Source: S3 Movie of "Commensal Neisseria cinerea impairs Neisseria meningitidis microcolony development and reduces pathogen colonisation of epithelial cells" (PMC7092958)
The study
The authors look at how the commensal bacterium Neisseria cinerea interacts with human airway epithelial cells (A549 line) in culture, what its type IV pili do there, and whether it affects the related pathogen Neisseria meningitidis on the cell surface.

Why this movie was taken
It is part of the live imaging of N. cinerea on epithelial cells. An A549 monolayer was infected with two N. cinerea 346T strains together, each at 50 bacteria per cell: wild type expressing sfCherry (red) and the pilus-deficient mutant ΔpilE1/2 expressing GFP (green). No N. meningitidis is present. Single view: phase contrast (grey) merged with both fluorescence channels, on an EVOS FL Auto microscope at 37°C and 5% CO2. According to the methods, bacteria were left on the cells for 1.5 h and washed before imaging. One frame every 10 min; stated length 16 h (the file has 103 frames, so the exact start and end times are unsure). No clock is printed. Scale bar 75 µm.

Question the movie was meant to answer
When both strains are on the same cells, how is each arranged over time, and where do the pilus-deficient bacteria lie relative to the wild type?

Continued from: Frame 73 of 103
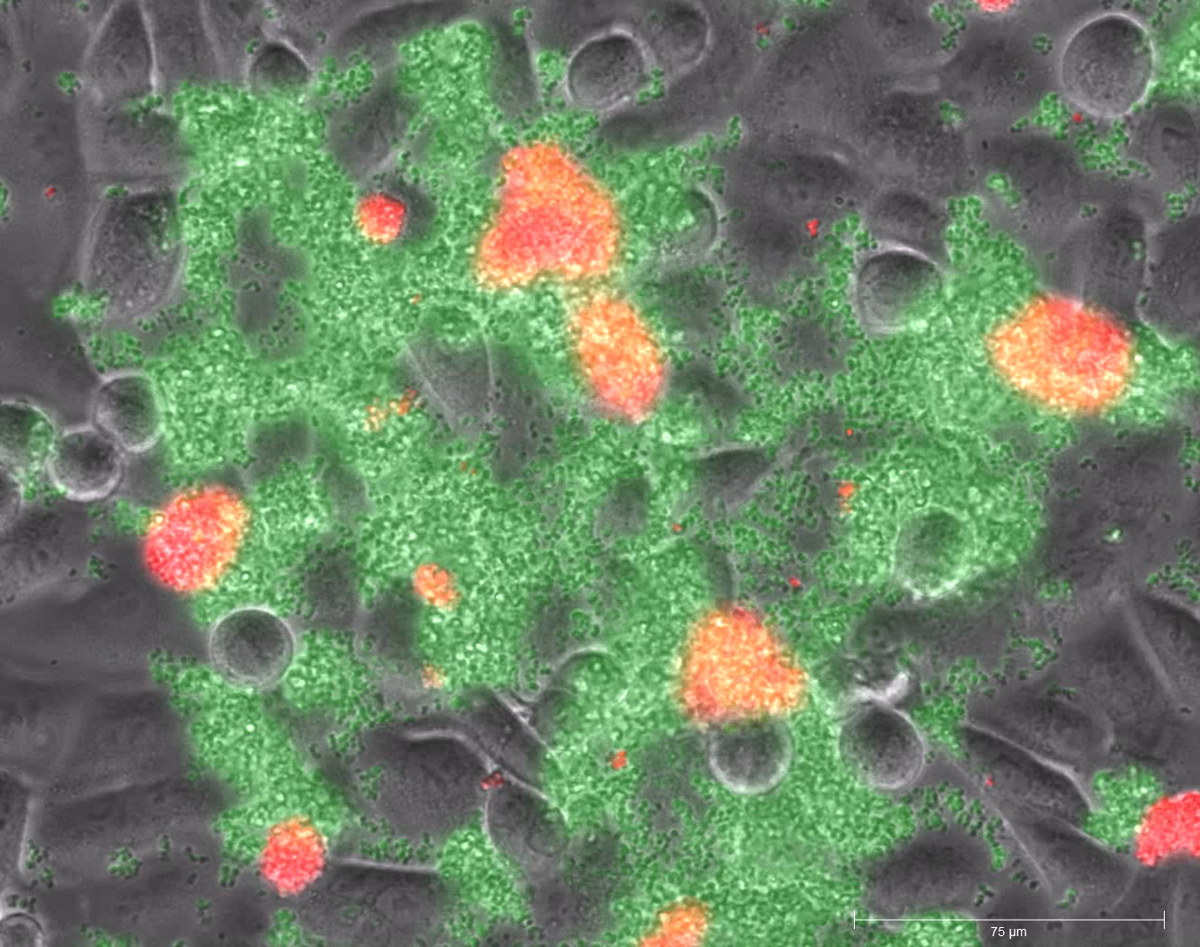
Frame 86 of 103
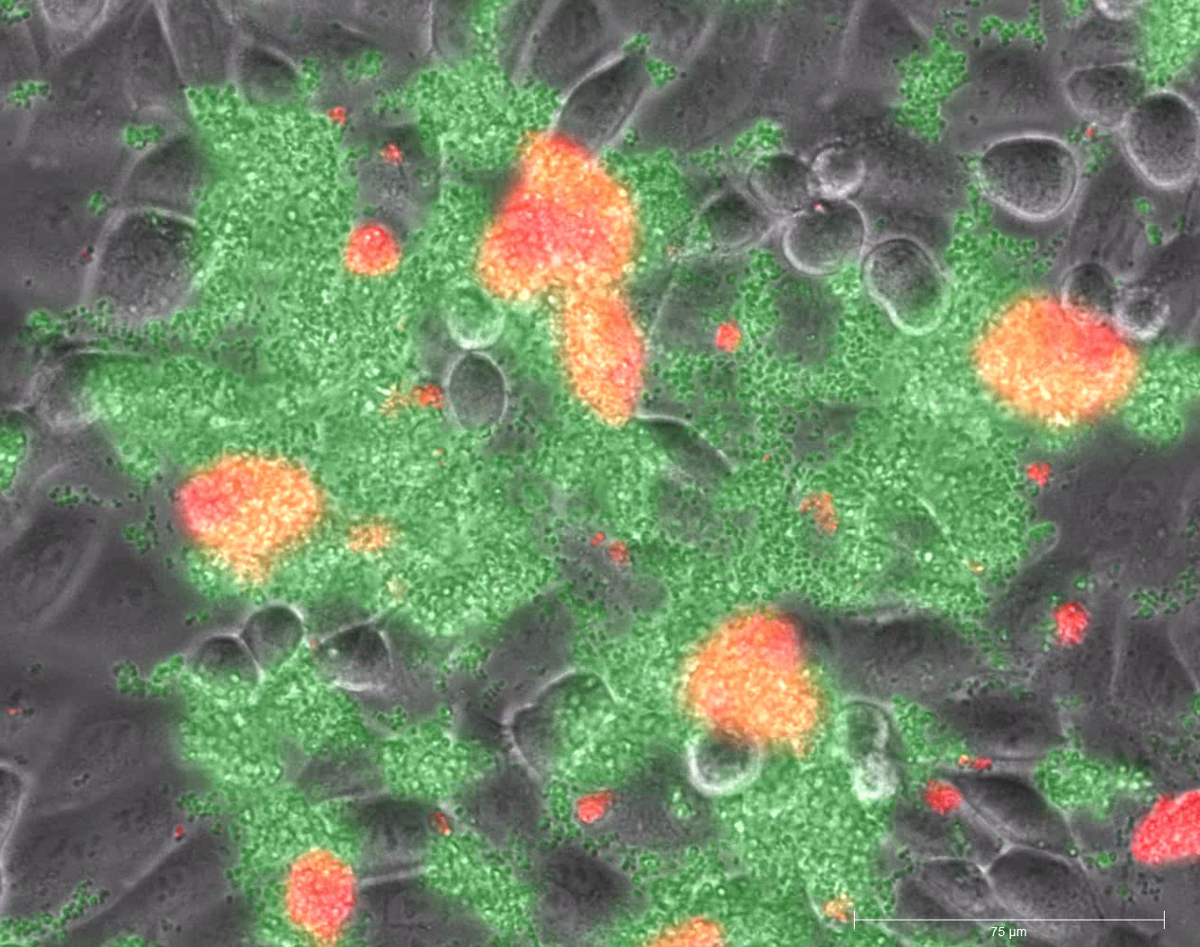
Wild-type aggregates keep growing by capturing neighbours, but large ones now merge slowly. The bridged upper cores broaden their neck within about 20–30 minutes, then remain a dumbbell with a neck near 17 µm for about an hour and a half. Earlier fusions rounded up faster, so size, substrate anchoring or a stiffer pilus network may now resist rearrangement. The left core lengthens from about 28 to 35 µm and shifts roughly 14 µm onto the ΔpilE1/2 mat, its trailing edge moving too, so it creeps as well as grows. A small cluster appears at its lower margin and becomes a lobe within 10 minutes, showing that recruitment supplements growth.

As this core moves onto the mat, GFP overlap spreads over its mutant-facing side, while the part still beside bare epithelium stays GFP-free. This favours mutants lying over or under the core, or entering its margin, although depth remains unresolved. New wild-type clusters appear between frames at 5–8 µm, too abruptly for growth alone, so resettling or transport is likely.

A549 cells still divide; one pair within the mat flattens and mutants fill the surrounding gaps. The cell beneath the central core remains round, making normal mitosis still less likely.

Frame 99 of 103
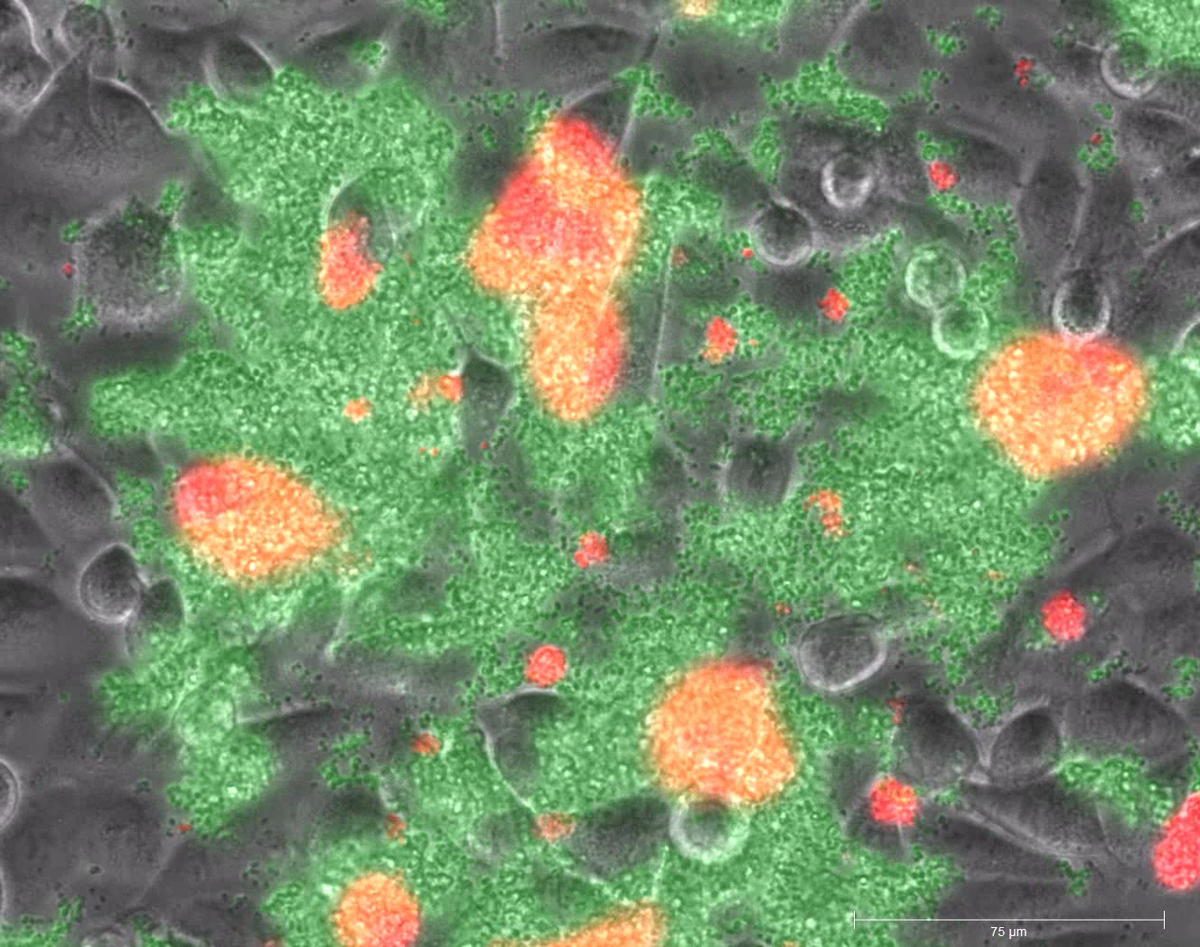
Wild-type aggregates are absorbing their satellites, and the captures show liquid-like behaviour. A small cluster with strong GFP overlap closes on the left core from the mat, touches it within about 10–20 minutes and becomes its tail. The core stays teardrop-shaped for over an hour, then rounds into an ellipse about 40 µm long. A small cluster beside the right core hovers near its edge for well over an hour, then fuses within 10 minutes as a bump. The bridged upper cores' neck widens from about 18 to 23 µm, nearly the width of the smaller lobe, so the stalled fusion was slow rather than arrested. Pilus cycling probably drives this rearrangement.

GFP overlap does not simply rise. The right and central cores become more covered, the central one keeping only a thin GFP-free cap, but the upper pair changes little. The left core's GFP-free cap shrinks as it extends over the mat, then grows again as the tail retracts. Mutants growing inside it could hardly leave so fast, so most probably lie above or below it. The ΔpilE1/2 mat's covered area rises by only about 5%, perhaps because growth slows or goes into thickness.

A549 cells still round up, one flattening again inside the mat, so infection has not stopped host shape changes. The cell beneath the central core remains round.

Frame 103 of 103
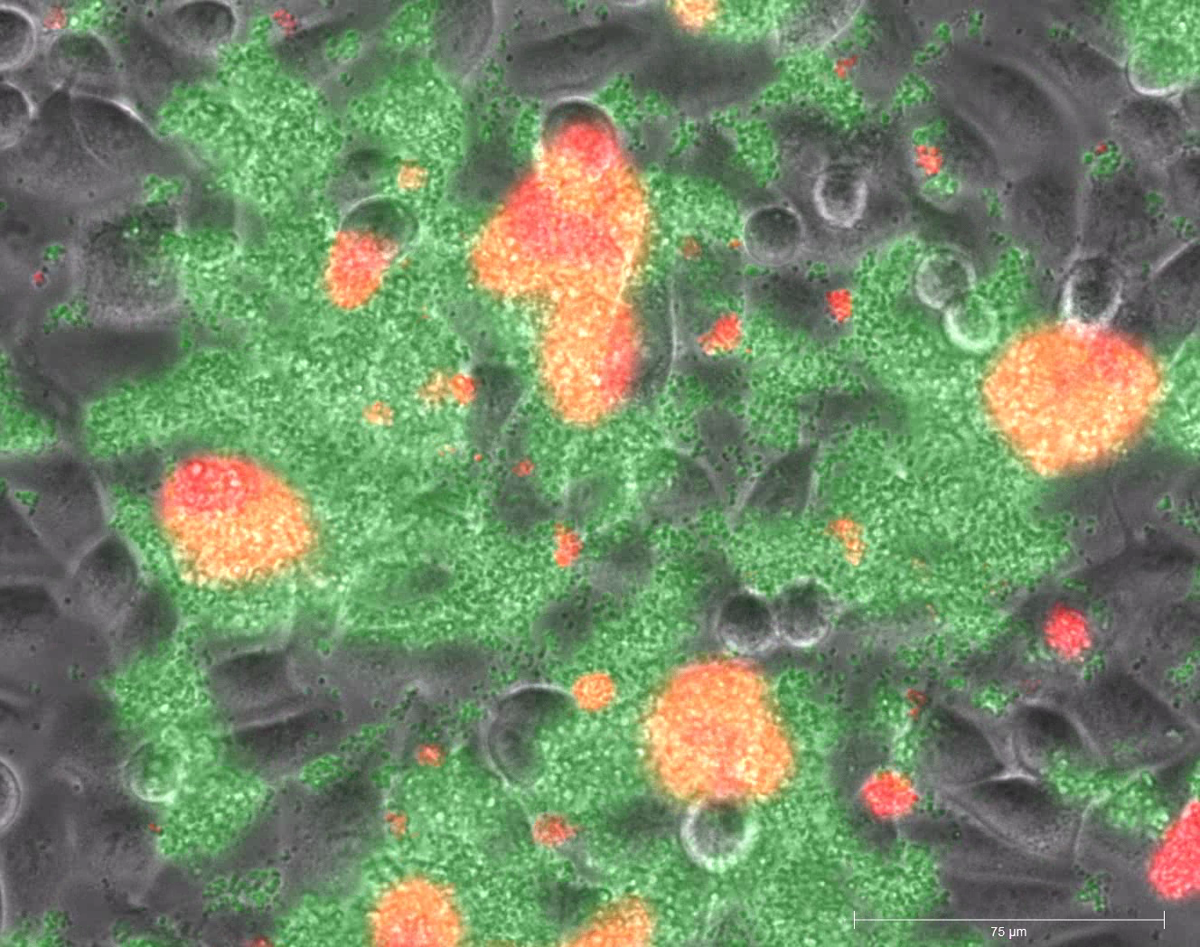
Wild-type aggregates still move and reshape as units, and two of them help explain the GFP overlap. A small, mostly GFP-free cluster leaves the edge of a host cell, travels about 13 µm into the ΔpilE1/2 mat beside the central core, and acquires GFP signal within about 10–20 minutes. Conversely, the left core draws back from the mat as it shortens and rounds, and its GFP-free cap enlarges although its area barely changes. Mutant growth or loss inside a core could hardly be that fast, so overlying, underlying or adhering mutants, or their out-of-focus light, explain the overlap better. The upper pair stays about 72 µm long, with a neck almost as wide as its smaller lobe.

The rounded A549 cell above the central core divides within 10 minutes and its daughters remain as a pair, so mitosis continues under heavy colonisation. Below the left core, bare host surface widens as the mutant sheet recedes, probably displaced by epithelial movement.

The movie thus ends with compact wild-type cores largely surrounded by a mutant mat: pili are needed for neither attachment nor spread here, but probably set who clusters with whom.

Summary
Both *N. cinerea* strains colonise living A549 cells, but cells with and without pili build different communities. At the start (frame 1), wild type holds a few compact foci while ΔpilE1/2 is scattered as cocci and loose patches, so pili are not required for attachment. By about 4 h (frame 27), both have multiplied: wild-type foci reach 14–16 µm, and mutant patches begin fusing into sheets. From about 5 h, wild-type aggregates also enlarge in abrupt steps by fusion and capture, probably through pilus–pilus contacts, and some relocate together with attached mutants. By 10–14 h (frames 60–86), mutants form a near-continuous mat around most cores, and large cores bridge but round up slowly. At about 17 h by frame count (frame 103), the large single wild-type cores are roughly 38–43 µm long and the fused upper pair about 72 µm, within or beside the mat. A549 cells keep rounding and dividing, and their movements probably displace both strains, so the final arrangement reflects bacterial growth, unequal cohesion and a moving host surface.

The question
Wild type forms compact, fusing aggregates, whereas ΔpilE1/2 forms loose patches that merge into a surrounding mat. Each strain alone in the companion movies shows the same habit, so neither arrangement needs the other strain. Mutants lie mainly outside wild-type cores, first beside or partly around them (frame 27), then around most central ones (frames 60–103). The association is not obligatory: some wild-type clusters sit on sparsely colonised epithelium. The movie answers the arrangement clearly but the exclusion only partly. GFP overlaps sfCherry increasingly by frames 86 and 103. Aggregates of sfCherry wild type alone give no such signal, so this is not sfCherry bleed-through, but a single widefield view cannot separate mixing from mutants above or below. In colonies on solid medium, the same pilin deletion segregates to the edge whichever fluorophore it carries (PMC8263058), which supports pilus-based sorting; without a complemented strain this movie cannot prove it on epithelium.

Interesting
1. Strain overlap follows what lies beneath, and it reverses. The left core gains GFP overlap as it moves onto the mat, then its GFP-free cap grows from about 76 to 203 µm² between frames 94 and 103 as it draws back. Many mutants may therefore lie under or over the cores rather than inside them. Moderate confidence; test with confocal sections.

2. Fusion slows as aggregates grow. Early clusters merge and become compact within about an hour, yet the upper pair stays about 72 µm long nearly five hours after touching, although its neck widens to about 23 µm. In the wild-type-only movie, an even larger pair also keeps a notch about five hours after touching, so a mutant mat is not required. Larger size, anchoring or a stiffer pilus network could resist rearrangement. Moderate confidence for slowing, low for cause; compare size-matched fusions in wild type and a retraction-deficient (ΔpilT) mutant, on cells and on glass.

3. The A549 cell beneath the central core rounds up near frame 40, becomes two-lobed around frames 48–52, returns to a single sphere and stays round to frame 103, over ten hours in all. It could have failed cytokinesis, be arrested in mitosis, dying or mechanically detached; neighbours still divide. Low confidence, one cell; test with chromatin and death reporters, comparing cells with and without overlying aggregates.

